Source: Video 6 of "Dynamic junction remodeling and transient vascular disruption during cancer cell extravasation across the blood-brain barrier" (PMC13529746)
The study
The authors made a knock-in zebrafish line, Ki(cdh5-eGFP), in which eGFP is fused to the endogenous junction protein VE-cadherin. They inject human cancer cells into the circulation of living larvae and film how the cells interact with brain blood vessels.

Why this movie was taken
It tests a third tumour type, A375 melanoma, under the same conditions as the breast and lung cancer cells. TagBFP-labelled A375 cells (shown in magenta) and Alexa 568-dextran (red, marks the vessel contents) were injected together into the common cardinal vein of a 3 days post-fertilization larva. Green is VE-cadherin-eGFP, at endothelial cell junctions. Single panel, colours merged; confocal z-stacks (1 µm steps) every 5 min, clock in hh:mm from 00:00 to 04:40. Scale bar 20 µm.

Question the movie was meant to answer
What do the melanoma cells do in the brain vessels over time, and do the VE-cadherin signal and the location of the dextran change near them?

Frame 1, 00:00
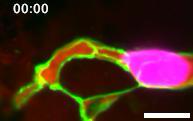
Brain capillaries in this larva are tubes of thin endothelial cells, held edge to edge by VE-cadherin, whose homophilic bonds across neighbouring membranes, anchored to actin through catenins, help seal the wall while still allowing remodelling. VE-cadherin-eGFP expressed from its own locus therefore maps the junctions, and dextran reports where plasma can go. The experiment asks whether an arrested melanoma cell disturbs those junctions, lets dextran escape, or leaves the vessel.

At the start, the A375 cell is lodged inside the vessel, probably trapped by size: it is about 28 µm long and 16 µm wide, while the neighbouring lumen is only about 5–8 µm across. The wall bulges around it, and its tapered end points into the narrower branch. Dextran lies on both sides of it, so plasma reached both segments, though one frame cannot show whether flow continues past it. VE-cadherin runs continuously along the curved branch, and a faint line across the tumour cell is probably an endothelial junction overlying it. Dextran stays largely within the lumen, with only weak haze in the tissue, so there is no obvious leak. The thin VE-cadherin strands bridging the lower side of the loop hold little visible dextran, so they may be narrow, collapsed or unlumenized connections.

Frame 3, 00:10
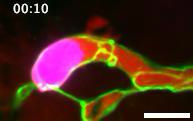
The melanoma cell was only temporarily held up: it squeezes about 45 µm along the branch in 10 minutes and now plugs the far bend, its leading end at the junction with the next branches. At over 4 µm/min while filling the lumen, it is probably pushed mainly by blood pressure, although active deformation could help.

The endothelial tube stretches to let it through. Behind the cell, the formerly narrow segment remains about twice as wide and full of dextran. VE-cadherin there is redistributed from simple borders into small loops near the crest, probably junctions buckled or reshaped by the passage, but the wall persists. Beyond the plug, the small side branch loses most of its dextran, consistent with blocked inflow, while the lower connection fills more, so part of it is lumenized.

A new dextran patch lies just outside the crest. It may be plasma leaking through strained junctions, but dextran taken up by a nearby cell is also possible.

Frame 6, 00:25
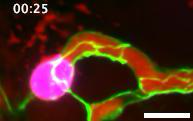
The melanoma cell settles into the bend and stretches it into a pouch, but it is still inside the endothelium. From 00:15 its far side swells beyond the brightest junctional border, and the cell rounds up to about 20 µm, probably because the tight lumen no longer moulds it. Yet a thin, smooth VE-cadherin rim follows this outer part, and VE-cadherin signal lies over all of it, at about the level seen when the cell was plainly in the lumen. The downstream branch still joins that rim, so the cell has probably pushed into the branch mouth and ballooned it. The bright VE-cadherin ring crossing the cell, roughly 7–10 µm wide, is then probably a junction where the vessel opens into the pouch, not the edge of an exit. In other zebrafish work, endothelium encloses arrested tumour cells before they leave (PMC8222393; PMC4277486).

Dextran patches multiply in the tissue outside the bend while the cell is still covered. Strained junctions may leak, but scavenging brain lymphatic endothelial cells in zebrafish also take up dextran (PMC5457137). Behind the cell, the crest's junctional loops straighten into continuous borders, so that wall recovers. Dextran in the lower connection comes and goes, so its earlier filling was not a lasting change.

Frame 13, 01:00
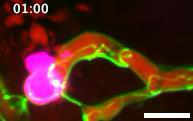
The melanoma cell begins to break out of its endothelial pouch, while the lumen reopens behind it. Little changes until about 00:35. Then a bud without VE-cadherin appears beside the junctional ring at 00:40 and swells by 00:55 into a second lobe about 12 µm wide. By 01:00 only about a fifth of the cell's projected area is free of VE-cadherin; the first lobe keeps its thin rim and overlying signal, so most of the cell is still enclosed. The bud's smooth, rapid growth suggests pressure-driven, bleb-like flow of cytoplasm through an opening, probably powered by tumour-cell actomyosin; confined A375-M2 cells make such blebs, with myosin at their base (PMC8423822).

Dextran refills the space the enclosed part vacated, and a continuous VE-cadherin border lines the inner wall. The ring condenses into bright clumps at the exit, probably endothelial junctions drawing in as the cell leaves. A small TagBFP-positive piece in the lumen upstream may be a trailing process or a shed fragment.

The lower connection holds dextran more steadily, so perfusion there may be returning. Tissue dextran expands abruptly at 00:50, as the bud grows, then falls by about half in five minutes; the timing strengthens local leakage, but uptake by nearby cells or patches moving through the imaged depth remain possible.

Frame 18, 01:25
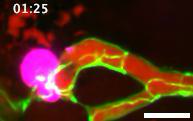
The melanoma cell is emptying its enclosed part through a narrow exit into a single outer lobe. The second lobe grows to a sphere about 16 µm across while the first shrinks to a remnant roughly 10 µm wide, fastest between 01:10 and 01:20. The share of the cell free of VE-cadherin more than doubles, from about a fifth to nearly half. Cytoplasm is probably being squeezed outward by actomyosin tension.

VE-cadherin stays around the shrinking lobe and gathers at the neck, but outlines none of the sphere: the endothelial pouch folds down as it empties, and the exposed lobe lies outside it. The dense neck signal suggests junctions drawing in around the opening, although overlapping folds would also look bright.

Dextran appears on the far side of the remnant from 01:10, in the space left by the pouch, and fills a rounded lumen beside it by 01:25, so the plug is loosening. Upstream, the junctional ring flattens into a transverse border, and the lower connection stays filled. Tissue dextran rearranges without clear net spread, arguing against a large ongoing leak. The separate TagBFP piece now sits at the outer wall, favouring a shed fragment.

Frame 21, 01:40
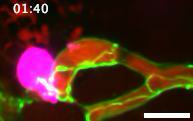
The vessel wall is remodelling behind the melanoma cell, and perfusion of the crest falters. The crest partly collapses and loses much of its dextran at 01:35, then refills and bulges to about 10 µm by 01:40. A dextran-poor gap persists beside its upstream transverse junction, and the adjoining segment narrows from roughly 8 to 5–6 µm. Local narrowing or an unlabelled blood cell could impede inflow there; the lower branch also dims at 01:35, so a wider dip in inflow may contribute. Reopening of the lumen is therefore unstable, although dextran remains beside the exit site.

The crest's junctional borders also shift: its inner edge straightens and the transverse border moves about 4 µm toward the tumour, consistent with lower pressure or endothelial tension.

The melanoma cell's remnant becomes a short tail, with VE-cadherin gathered in a dense streak along it, consistent with passage through a narrow opening. Only about half of the cell's projected area is clear of VE-cadherin, so exit is far from complete. Tissue dextran, already widespread at 01:30, extends along the crest's outer side as the crest empties, then recedes; escape of crest contents is possible, but that earlier spread makes the link weak. The TagBFP fragment shifts between lumen and outer wall, so whether it has left is unclear.

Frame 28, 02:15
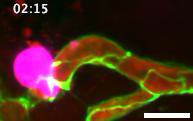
The crest regains a continuous lumen while the melanoma cell's exit stalls. By 01:50 dextran bridges the gap at the transverse junction, and the narrowed segment then widens from about 5–6 to 7–8 µm as the bulging crest slims. Inflow is probably recovering, so the constriction was transient.

The outer sphere barely changes, while the remaining tail rounds into a lobe about 10 µm wide, still crossed and partly rimmed by VE-cadherin. The share of the cell clear of VE-cadherin stays near half, so endothelium probably still holds this part. VE-cadherin condenses from a streak into a compact, branched cluster at the neck, and the crest's lower corner draws about 5 µm toward the tumour, leaving only a faint strand to the lower vessel. Endothelial actomyosin may be gathering junctions around the neck.

Dextran persists beneath the lobe from 01:50, perhaps in a reopening lumen or a local leak pocket. Tissue dextran fades, weakening the case for sustained leakage, although vessel dextran dims too.

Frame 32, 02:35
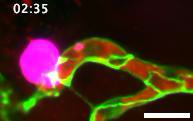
Vessels across this network abruptly empty and narrow together, probably because inflow or pressure falls, while the melanoma cell resumes its exit. Between 02:25 and 02:30, dextran-filled area drops by about a third in the crest, nearly half upstream and four-fifths in the lower branch, and the wide vessel beyond the tumour cell collapses to a thick VE-cadherin strand. Such synchrony suggests a wider circulatory change rather than the local plug. The 01:35 crest collapse might therefore also have been partly a pressure fluctuation. No matching dextran cloud appears in the tissue, so leakage is an unlikely cause of the emptying. By 02:35 the crest and upstream segment have largely refilled, but crest dextran is patchy, probably because slow blood cells exclude it; the lower branch recovers only about half, and the vessel beyond stays collapsed.

The enclosed lobe shrinks from about 10 to 6 µm, already declining before the collapse, and about 60% of the cell is now clear of VE-cadherin, so the tumour cell is probably still drawing cytoplasm outward. VE-cadherin thickens between sphere and crest, consistent with endothelium closing the exit, though folding would also brighten it. Dextran beneath the lobe outlasts the collapse, favouring a trapped pocket.

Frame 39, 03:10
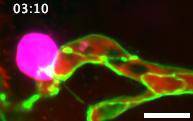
The melanoma cell has gathered into a single round body outside the crest, and the endothelium appears to be walling it off while still holding its base. The small lobe merges into the sphere, and the body shifts about 3 µm away from the vessel, but the part clear of VE-cadherin stays near 60%, so release itself does not advance. Beside it, dextran fills the crest, whose pointed corner rounds into a blunt lumen end lined by a continuous VE-cadherin border. Restored pressure and junctional tension could both produce this shape, but dense VE-cadherin across the tumour base means some attachment or overlap remains.

Junctions are rearranged nearby: a VE-cadherin cluster separates from the tumour contact by 02:50 as a compact, ring-like patch, while the crest's junctional loop thins. Dark patches that shift through the dextran are probably blood cells.

Dextran beneath the tumour swells by 03:00, weakening my trapped-pocket reading: plasma probably reaches it, through a small lumen or a leak. It lies where the cell's endothelial pouch had been, between the crest and the vessel beyond, which favours a remnant of that lumen. The vessel beyond stays collapsed, and its VE-cadherin link to the neck is interrupted. The TagBFP fragment dims and loses its compact outline inside the crest.

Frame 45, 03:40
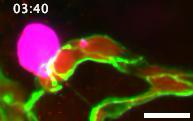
The melanoma cell pulls or is pushed further from the vessel while its base stays tethered. It changes from a sphere to a pear about 24 µm long, its body shifting some 2 µm further outward as the base tapers. The triangular VE-cadherin patch across that base narrows into a band along the lumen's end, consistent with endothelial junctions drawing together under the departing cell, though the remaining overlap means release is incomplete.

Dextran evenly fills the blunt lumen end without a visible outward plume, so this wall is holding plasma. Upstream, blood-cell-like gaps pass, then by 03:40 the link to the crest narrows and loses dextran. Crest plasma may therefore be temporarily stagnant.

The pocket beneath the tumour persists, now partly rimmed by VE-cadherin and close to the strand of the vessel beyond, favouring a small lumen over a leak. Dextran also appears around that vessel's far end, through reperfusion or drift into view. The TagBFP fragment is again one compact spot, so it remains lodged at the crest wall.

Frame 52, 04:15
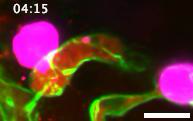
A second melanoma cell arrives and lodges in the upstream vessel, at the fork feeding the crest and lower branch. It enters view at 04:10 and five minutes later is about 18 µm across, in a segment roughly 12 µm wide, so it was probably carried by blood flow and trapped by size. A faint VE-cadherin edge around its front suggests stretched endothelium. The crest's upstream link had already lost dextran and VE-cadherin signal by about 04:00, so this plug did not cause that. VE-cadherin also fades at the fork itself, while another vessel comes into view beyond the tumour, so this side is mainly drifting out of the imaged depth; loss of the link cannot be inferred.

The crest nonetheless stays dextran-filled and widens near the first tumour cell. That cell shortens from its pear shape, passes through a bilobed form and rounds up, but keeps a small lobe in the pocket beneath, so its release has not advanced. The pocket swells to about 16 µm, fastest after 04:05, while VE-cadherin spreads across it as an irregular mesh. Its sharp boundary favours an expanding, junction-bearing lumen, but local leakage remains possible.

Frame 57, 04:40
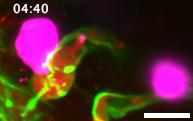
The second melanoma cell keeps deforming and moves about 3 µm forward at the fork, but whether it is leaving the vessel cannot be told. Until 04:25 it stays a lodged plug beneath VE-cadherin signal; at 04:30 a VE-cadherin line runs across it, with a strip of the cell beyond that line and a junctional loop at its rear, so it may be bulging past a junction. It turns angular at 04:35 and is a sphere about 17 µm across by 04:40. VE-cadherin over it is then faint and blurred, but the neighbouring wall fades too and the cell's own edge blurs, so a change of depth, or a move into another branch, explains this as well as an exit does.

The first cell returns to a pear shape about 24 µm long, still tethered by its VE-cadherin-rich base. Beside it, the crest's outer border becomes continuous with that of the dextran pocket while the intervening VE-cadherin patch compacts into an oval, strengthening the lumen reading; the two lumens may be joining. The upstream part of the crest loses VE-cadherin and dextran together, so it is probably leaving the imaged depth and says little about perfusion. No spreading leak is obvious.

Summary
VE-cadherin holds brain endothelial cells together around the lumen, and blood pressure keeps that tube open. A melanoma cell wider than the capillary arrests at 00:00, then squeezes about 45 µm to a bend by 00:10, probably pushed mainly by blood. The wall stretches around it but persists. From 00:15 the cell swells into a pouch still rimmed and covered by VE-cadherin. Exit begins at 00:40, when a bleb-like lobe without VE-cadherin appears; about a fifth of the cell's projected area is uncovered by 01:00, nearly half by 01:25 and about 60% by 02:35. VE-cadherin concentrates at the neck as dextran refills the vacated crest. Exit stalls near 02:15, resumes by 02:35, and leaves one round body outside the crest by 03:10. Its base remains tethered at 04:40.

Vessel shape and filling stay unstable: several segments empty together at 02:30, and the lower branch recovers only partly. Meanwhile a dextran pocket grows beneath the tumour, where the pouch had been, and gains VE-cadherin. A second melanoma cell lodges upstream at 04:10–04:15; its fate is not shown.

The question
The movie answers partly. The melanoma cell arrests, moves along the vessel, is first enclosed by stretched endothelium and then transfers most of its body outside within about three hours, but full release is not shown. VE-cadherin clearly reorganizes near it: junctions loop, gather at the neck and form a dense border at its base (00:10, 02:15, 03:10), although overlapping folds may add brightness. Dextran leaves and refills vessel segments. Tissue patches appear while the cell is still covered, expand abruptly at 00:50 as the uncovered lobe grows, fluctuate until about 01:35 and largely fade by 02:15. This fits brief, local leakage, but uptake by nearby cells is possible. Another tumour cell filmed in this study follows the same order: covered by VE-cadherin, then an uncovered lobe within about an hour, as tissue dextran peaks. Even so, few cells, projected stacks and no matched tumour-free comparison cannot establish cause.

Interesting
First, the cell exits in two steps: an endothelial pouch, then a bleb-like lobe without visible VE-cadherin. Pouching around arrested tumour cells is known in zebrafish (PMC8222393; PMC4277486), and confined A375-M2 cells can bleb (PMC8423822). Confidence is good for the sequence and moderate for the opening itself, because VE-cadherin marks junctions better than whole membranes; an endothelial membrane reporter in unprojected stacks would show any thin cover, and inhibiting tumour-cell myosin would test what drives the lobe.

Second, the pocket beneath the tumour becomes a sharply bounded, VE-cadherin-bearing space that appears to join the crest by 04:40. Its position suggests the emptied pouch is reopening as a lumen toward the collapsed vessel beyond. Confidence is moderate, since local leakage remains possible; endothelial membrane imaging and late tracer injection would test lumen continuity.

Third, several segments emptied together at 02:30, suggesting a wider circulatory change (moderate confidence). In the zebrafish midbrain, blocking flow can trigger vessel pruning (PMC3419171), but the fading of the crest's upstream link by about 04:00 is mainly drift out of depth and is no evidence for it. Recording heartbeat and blood-cell speed, with deeper stacks and tumour-free larvae, would separate these.

